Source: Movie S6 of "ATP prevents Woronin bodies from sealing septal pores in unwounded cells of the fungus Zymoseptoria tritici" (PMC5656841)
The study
The authors use electron microscopy and live imaging to study Woronin bodies in the wheat pathogen Zymoseptoria tritici. These small peroxisome-derived organelles sit near the septal pore, the opening in the cross-wall (septum) between neighbouring cells of a fungal filament. Single cells are ruptured with a laser.

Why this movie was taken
It is one of the laser-rupture experiments in living cells carrying two markers. ZtHex1-eGFP (green in the overlay) labels Woronin bodies, with some weaker signal in the cytoplasm; several neighbouring Woronin bodies can merge into one spot in the light microscope. mCherry-ZtSso1 (red in the overlay) labels the plasma membrane, including at the septum. The same field is shown three times: ZtSso1 alone (left), ZtHex1 alone (middle), overlay (right). The lower cell is the one ruptured, with a 405 nm laser (200 ms pulse in the methods); the upper cell is not targeted. The exact moment of the pulse in the clip is not stated. The clock shows seconds and milliseconds, from 0 to 9.932 s, about 0.1 s per frame. Scale bar 2 µm.

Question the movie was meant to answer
How do the Woronin bodies and the septum behave when the cell on one side is ruptured?

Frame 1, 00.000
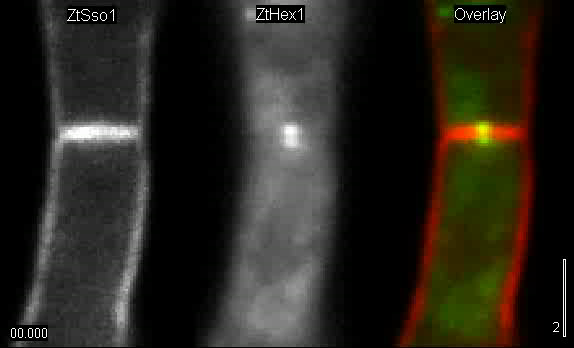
Two neighbouring cells of a Zymoseptoria tritici filament are intact here, sharing a cross-wall whose central pore normally lets cytoplasm pass between them. That continuity is also a liability: a fungal cell is under turgor, so if one cell bursts, pressure should drive its neighbour's cytoplasm out through the pore. Woronin bodies, dense organelles with a self-assembled Hex1 protein core, wait beside the pore and plug it upon wounding; in this species three or four lie at each septum, and each is about three times wider than the pore, 129 against 41 nm [PMC5745230]. The laser will remove pressure from the lower cell, testing whether the Woronin bodies move, and whether the septum itself gives way under a one-sided load.

For now the system looks at rest. ZtSso1 outlines both cells without a visible break, and the septum runs straight across, as expected if turgor is similar on both sides. It is brighter than the side membranes, probably because it carries a plasma membrane on each face. The Woronin bodies form two touching ZtHex1 spots at the middle of the septum, stacked along the filament about 0.3 µm apart. That is the spacing expected of bodies waiting on opposite faces of the pore, though each spot may hold more than one, and the pore cannot be seen as open or plugged. Weaker cytoplasmic ZtHex1 signal fills both cells, so the lower one has not visibly lost its contents.

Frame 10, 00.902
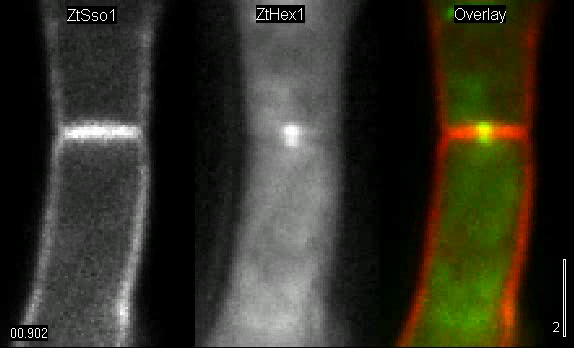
Both cells stay pressurised and sealed for almost a second, so this stretch is a baseline for the resting pore. The two Woronin body spots hold steady, staying about 0.3 µm apart with less than 0.05 µm of movement, while the fainter cytoplasmic ZtHex1 pattern shifts slightly, which suggests they are held there rather than drifting freely. In other ascomycetes, Lah proteins tether them at the pore [PMC5345055]. One spot lies at the septum or just on the upper cell's side, the other about 0.25 µm into the lower cell's side. The marker images may not be perfectly aligned, but this fits bodies waiting on both faces.

At the last moment the ZtHex1 signal rises abruptly, most strongly toward the far end of the lower cell, but the surroundings brighten too, so this is probably light from the laser pulse rather than new or moving Hex1. If the pulse has begun, its mechanical effect has not reached the septum: ZtSso1 still shows a straight cross-wall and continuous side membranes, implying no large pressure difference yet.

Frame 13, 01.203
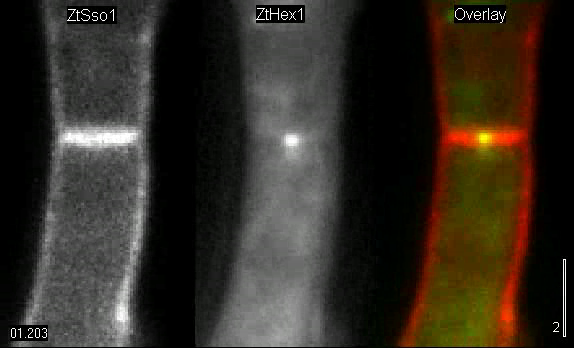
The lower cell has probably just been hit and is starting to lose pressure, and the Woronin bodies and septum respond together. Between 01.003 and 01.103 the resting pair of ZtHex1 spots gives way to one bright spot with a faint tail on the lower cell's side. The bright spot sits about 0.1 µm further toward the lower cell, relative to the septum, than the spot nearer the upper cell did. A Woronin body pressed from the intact side into the pore would make such a step; bodies merging from both faces, or a small focus change, are less simple readings. The step is too small to show a plug, but it comes within about 0.2 s of the first laser light, fast enough for pressure-driven closure.

The ZtHex1-wide brightening lasts two frames and is fading by 01.103, matching a 200 ms pulse; the accompanying fall in background supports laser light, so the dimmer lower cell cannot yet be taken as lost cytoplasm.

The middle of the septum moves about 0.15 µm toward the lower cell by 01.203, and its rim about 0.1 µm, leaving a very slight bow. The still-pressurised upper cell is probably pushing on a cross-wall that has lost its support. A bright patch on the lower side membrane stays put, so the lower cell's wall has not yet visibly recoiled.

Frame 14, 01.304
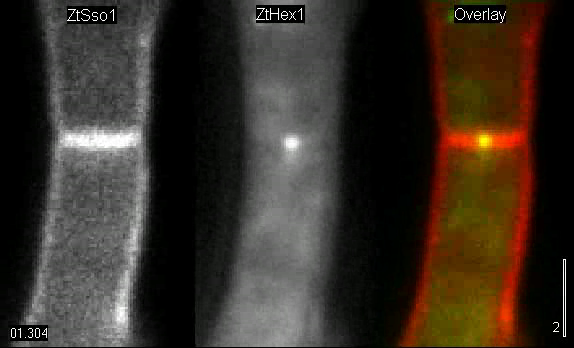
The pressure imbalance across the septum is probably growing, as the cross-wall both travels and bends further. ZtSso1 shows the middle of the septum displaced a little more toward the lower cell, by less than 0.1 µm, while its junctions with the side walls follow by about 0.06 µm, so the bow deepens only slightly, to about 0.1 µm. The upper cell's end is therefore advancing with its rim, not only its septum. The bright patch on the lower side membrane hardly moves, so the lower cell is probably being shortened or pushed in near the septum before it recoils as a whole. Turgor in the upper cell pushing on a flexible septum anchored at its rim explains the bow.

The Woronin bodies move with the septum and stay at its centre, as one compact ZtHex1 spot with a faint tail on the lower cell's side. The bright spot keeps the position relative to the septum that it took up at the pulse, so it is probably pressed into or against the pore, but sealing cannot be seen. Cytoplasmic ZtHex1 still fills the lower cell in a slightly rearranged pattern, so its pressure is apparently falling before any obvious loss of contents here.

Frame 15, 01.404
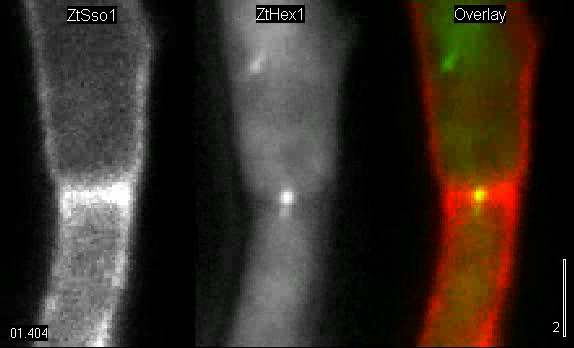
The lower cell has probably now lost much of its turgor, and this is the abrupt phase: within about 0.1 s its elastic wall shrinks and its end of the filament recoils. ZtSso1 shows the cell just below the septum narrowing by roughly a quarter, while the septum travels about 1.4 µm toward the ruptured side. The upper cell is dragged along largely as a block: a ZtHex1 spot deeper inside it, probably another Woronin body, is carried about 1.2 µm the same way. It keeps its width, so it is still pressurised and now ends in a rounded shoulder above a slimmer neighbour. The slight bowing before this was only the prelude.

The septum looks thicker, with bright ZtSso1 flanks running onto the lower cell's sides, and membrane signal across the lower cell brightens. That could be membrane slackening or folding as the cell shrinks, or tilt and motion blur, so the septum's curvature cannot be read here.

The bright Woronin body spot stays at the septal centre through this jolt, with the faint signal now about 0.4 µm away on the ruptured side. This supports firm attachment or pressure holding them there. The lower cell keeps cytoplasmic ZtHex1, so it has not emptied, and whether the pore is sealed remains unknown.

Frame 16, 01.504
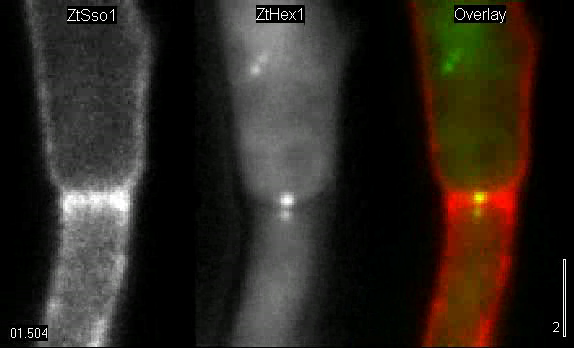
The fast collapse is nearly over: the lower cell has probably spent most of its turgor, and the intact upper cell now presses against a septum with little support behind it. After its 1.4 µm jump, the septum advances only about 0.1 µm more, and the lower cell narrows only slightly. The upper cell keeps its width, and its ZtHex1-filled cytoplasm now ends in a clear dome bulging toward the ruptured side, which supports a septum bowed by one-sided pressure, although the thick ZtSso1 band still hides its exact shape.

The Woronin bodies are again two distinct ZtHex1 spots, now about 0.4 µm apart instead of the resting 0.3 µm: a bright one at the tip of the dome and a fainter one on the ruptured side. The fainter one is probably the body or cluster that waited on the lower cell's face. Neither is swept away, which suggests tethering and argues against a strong jet through the pore.

Cytoplasmic ZtHex1 dims in the lower cell but holds up in the upper one: the ruptured cell is probably losing contents without visibly draining its neighbour. That fits a plugged pore, but so early it does not prove one.

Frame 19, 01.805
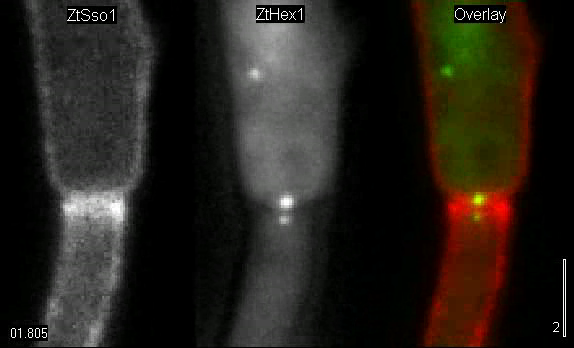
The ruptured cell is now slowly deflating while its neighbour holds, which makes a substantially restricted pore more likely. Cytoplasmic ZtHex1 keeps dimming in the lower cell, which narrows by about another tenth just below the septum, so it is probably still leaking through the wound. The upper cell keeps its width, its rounded end and most of its cytoplasmic signal. A fully open pore should have cost it pressure by now, but a slow leak cannot be excluded.

The brighter Woronin body spot stays at the tip of the upper cell's dome, while the fainter one moves about 0.1 µm further into the ruptured cell, widening their gap to nearly 0.5 µm. The two straddle the thick ZtSso1 band, supporting bodies on both faces. The fainter one may be loosening from the septum or following the shrinking cell.

The band stays thick now that movement has nearly stopped, so motion blur no longer explains it; folded membrane or a tilted, bowed septum fits better.

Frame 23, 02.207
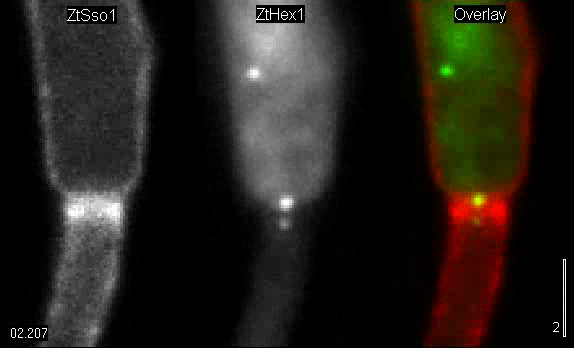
The ruptured cell keeps losing cytoplasm while its neighbour stays full, so the two cells now behave as nearly separate compartments. Cytoplasmic ZtHex1 dims further in the lower cell but not in the upper one. ZtSso1 still outlines the lower cell, so soluble contents are probably leaving while the plasma membrane stays, rather than the cell merely going out of focus. The sharp drop at 02.207 coincides with a darker background, so its speed may be partly an image-processing effect.

The upper cell keeps its width and rounded end, strengthening the case for a restricted pore. A separate ZtHex1 spot, probably another Woronin body, lies about 3.3 µm back near its side wall and barely moves, which argues against strong bulk flow toward the septum.

The brighter septal Woronin body spot holds at the dome's tip. The fainter one creeps less than 0.1 µm further into the ruptured cell, favouring gradual loosening or drift, since the surrounding wall narrows only slightly.

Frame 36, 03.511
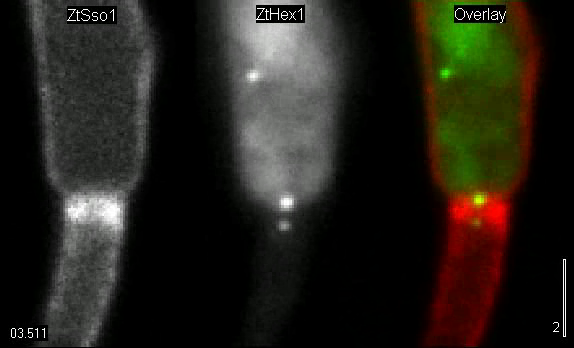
The two cells have settled into a lasting difference: the ruptured cell is nearly drained while its neighbour stays pressurised. Cytoplasmic ZtHex1 fades gradually to a trace in the lower cell but not in the upper one, so neither photobleaching nor a passing image effect explains the loss. The upper cell has kept its width and rounded end for over two seconds since the collapse, so its pore is probably well sealed, though a slow leak could be balanced by water uptake.

The septum no longer advances and the lower cell's width is nearly steady, suggesting that its elastic recoil is spent. The brighter Woronin body spot holds at the dome's tip. The fainter one creeps only about 0.05 µm further away, yet stays compact as the soluble signal leaves, as expected for a solid Hex1 core still loosely held. The distant spot near the upper cell's side wall shifts by less than 0.1 µm and briefly elongates, probably local jostling rather than recruitment to the pore.

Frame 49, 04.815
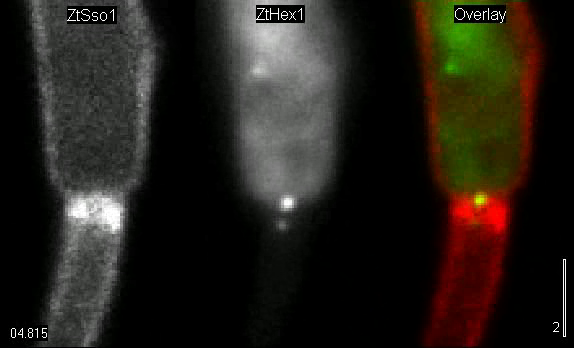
The barrier between the two cells is holding. The upper cell keeps its width, rounded end and ZtHex1-filled cytoplasm for another 1.3 s, while the last soluble trace in the ruptured cell fades further. The longer this contrast lasts, the harder it is to explain with an open pore, although a slow leak offset by water uptake remains possible.

The brighter Woronin body spot stays fixed at the septal centre, as expected if it is lodged in or over the pore. The fainter one barely moves and dims somewhat, probably through bleaching, loss of surrounding soluble signal or slight defocus rather than disassembly of its Hex1 core.

In the upper cell, the distant spot stays nearly still until about 04.4, then shifts roughly 0.2 µm inward and away from the septum, blurring as it probably leaves focus. That direction argues against recruitment or suction toward the pore and shows that the body is still mobile. The ZtSso1 band stays a little brighter at its two ends than at its centre, possibly because membrane gathers where the shrunken wall meets the septum.

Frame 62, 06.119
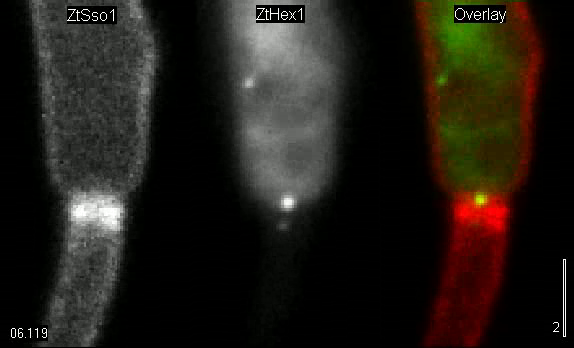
The sealed state persists and the spared cell looks alive: its contents keep rearranging while its shape does not change. It keeps its width and rounded end for another 1.3 s, and the brighter Woronin body spot stays fixed at the septal centre, as a lasting plug would.

Inside, rounded areas poor in ZtHex1 become clearer, with a brighter cytoplasmic strand between two of them. They are probably vacuoles or other organelles shifting through focus, and the slow, local change does not look like drainage toward the pore.

The distant ZtHex1 spot stretches obliquely and by 05.3 shows two lobes about 0.35 µm apart. The lobe nearer the side wall then becomes compact and shifts about 0.25 µm, mostly toward the septum, while a fainter partner stays behind, deeper in the cell. This favours two Woronin bodies moving apart over one moving body. The compact one still ends over 3 µm from the pore, so this is probably local motility rather than recruitment.

The ruptured cell keeps its width, and the fainter septal spot dims with little movement.

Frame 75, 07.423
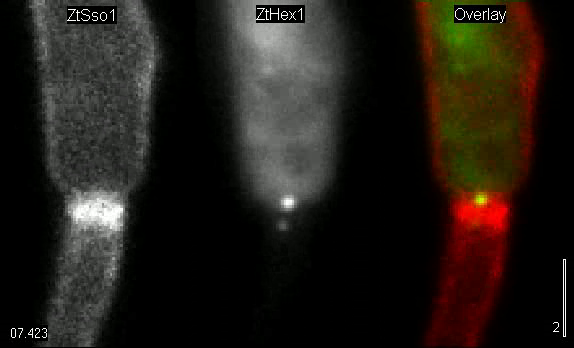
The seal persists while Woronin bodies in the spared cell keep moving. The distant ZtHex1 spot creeps about 0.15 µm further along the side wall toward the septum, and at 06.320 it is faint and has a second, equally faint partner about 0.7 µm deeper in the cell; by 06.521 neither is distinct. This again favours two bodies separating, though a new one could have entered focus. Both probably moved out of the focal plane; the nearer one fades almost 3 µm from the pore and neither is seen travelling to it, so plugging seems to rely on bodies already there.

The upper cell keeps its width and rounded end, and the brighter septal body stays fixed. Its cytoplasmic ZtHex1 flickers by up to about 15% from frame to frame, including a dip at 07.423, but shows no lasting fall, which argues against drainage through the pore, although a slight leak remains possible.

In the drained cell, the fainter septal body stays in place and looks at least as bright as before, which weakens progressive bleaching or Hex1 core disassembly as explanations for its earlier dimming.

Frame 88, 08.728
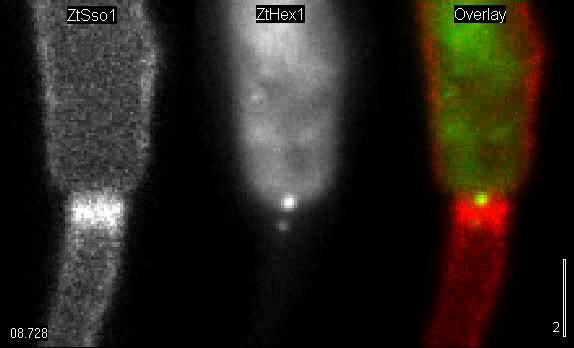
The seal is still holding, and the spared cell keeps reorganising its interior without losing volume. It keeps its width and rounded end for another 1.3 s, and both septal Woronin body spots stay in place, the brighter one at the septal centre. The drained cell does not narrow further.

Cytoplasmic ZtHex1 in the upper cell looks patchier and, after about 08.1, brighter by a tenth to a fifth. The drained cell and the fainter septal body brighten too, so much of this is probably image-wide rather than new protein; the patchiness fits organelles shifting through focus. Neither suggests loss of contents.

A faint ZtHex1 spot emerges near the upper cell's side wall from about 07.7, flickers, and looks ring-like by 08.728, roughly 2.8 µm from the septal body. It lies within about 0.2 µm of where a Woronin body faded from view at about 06.4, so it may be the same body returning slightly out of focus, or another small organelle. It is not seen moving to the pore, so there is still no sign of recruitment.

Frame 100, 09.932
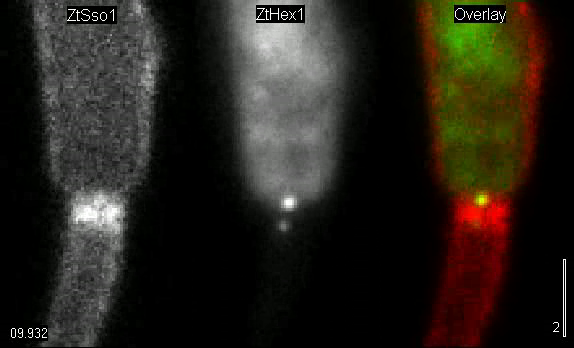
The seal holds to the end of the recording, about 8.5 s after the collapse, with the spared cell still full beside a drained neighbour. The upper cell keeps its width, rounded end and cytoplasmic ZtHex1, whose patches blur and shift as organelles probably move through focus. Both septal Woronin body spots stay in place: the brighter one at the septal centre, the fainter one about 0.6 µm away on the ruptured side.

The faint spot near the upper cell's side wall blurs into a hazy patch by 09.330, and a compact one appears briefly at 09.530, about 0.7 µm deeper in the cell. The patch is still there, so the compact spot is more likely a second body crossing focus; neither approaches the pore.

Overall, the movie supports rapid isolation by Woronin bodies already at the septum, without visible recruitment from deeper in the cell. In similar wounds of this fungus, about 85% of closures come from the intact side [PMC5745230], which fits the bright spot at the tip of the spared cell. The plug itself is not resolved, and without a cell lacking Hex1 for comparison, sealing by Woronin bodies remains an inference.

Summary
A septal pore lets neighbouring cells share cytoplasm, so a burst cell could drain its neighbour under turgor. At rest, the Woronin bodies already sat at the septal centre as two ZtHex1 spots about 0.3 µm apart, probably one group on each face. The laser pulse probably fell around 0.9–1.1 s. By 1.103 s the pair had become one bright spot with a faint tail, displaced about 0.1 µm toward the lower cell relative to the septum, probably an intact-side body pressed into the pore. By 1.1–1.3 s the septum was shifting and bowing slightly toward the lower cell, as expected when one side loses support. By 1.404 s the lower cell's elastic wall had abruptly shrunk by about a quarter in width, carrying the septum about 1.4 µm; it later narrowed by about 40% in all. From 1.5 s, cytoplasmic ZtHex1 faded in the lower cell, reaching a trace by 3.5 s, while ZtSso1 still outlined it. The upper cell kept its width, rounded end and cytoplasmic signal to 9.932 s. The brighter Woronin body spot remained at the septal centre, and a fainter one stayed nearby on the ruptured side. Sealing therefore probably relied on bodies already in place.

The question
The movie answers the question partly. The Woronin bodies make one small step toward the ruptured cell around the pulse (00.902–01.203) and then stay with the septum as it moves (01.304, 01.404). From 01.504 they are a brighter spot at the intact cell's tip and a fainter one on the ruptured side, neither of which is swept away (01.504–09.932). This matches the authors' description of similar wounds: bodies on the intact side plug the pore while those in the ruptured cell remain associated with the septum [PMC5745230]. The septum bows slightly, jumps toward the ruptured cell and then holds; its ZtSso1 band becomes narrower and thicker, hiding its final curvature. The lasting contrast between full and drained cells (02.207, 06.119, 09.932) shows that cytoplasmic loss is strongly restricted. The movie does not resolve a plug, exclude a slow leak or prove that Woronin bodies cause the seal; a Hex1-deficient cell is needed.

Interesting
First, the septal ZtSso1 band narrows by about a quarter by 2.2 s and by over a third by the end, and roughly doubles in thickness. The narrowing is clear; its cause is not. The contracting wall may squeeze the septal rim, folding membrane or bowing the septum, and perhaps tightening the pore. Three-dimensional imaging with a cell-wall dye, or electron microscopy after rupture, could test this.

Second, the fainter Woronin body drifts from about 0.4 to 0.6 µm from the brighter one, yet stays near the septum in a drained cell. The separation is fairly certain. The authors, captioning a companion movie, propose a flexible linker; here a stretched or loosened tether remains an inference. Labelling or deleting candidate tether proteins could test it.

Third, the spared cell's distant ZtHex1 spots keep moving, one by a few tenths of a µm toward the septum, but none reaches the pore, while its vacuole-like areas shift. This suggests continued intracellular motility and a wound response needing no rapid recruitment. Confidence is moderate, because bodies leave focus. Longer volumetric tracking, with and without cytoskeletal inhibitors, could separate active movement from diffusion and detect late recruitment.

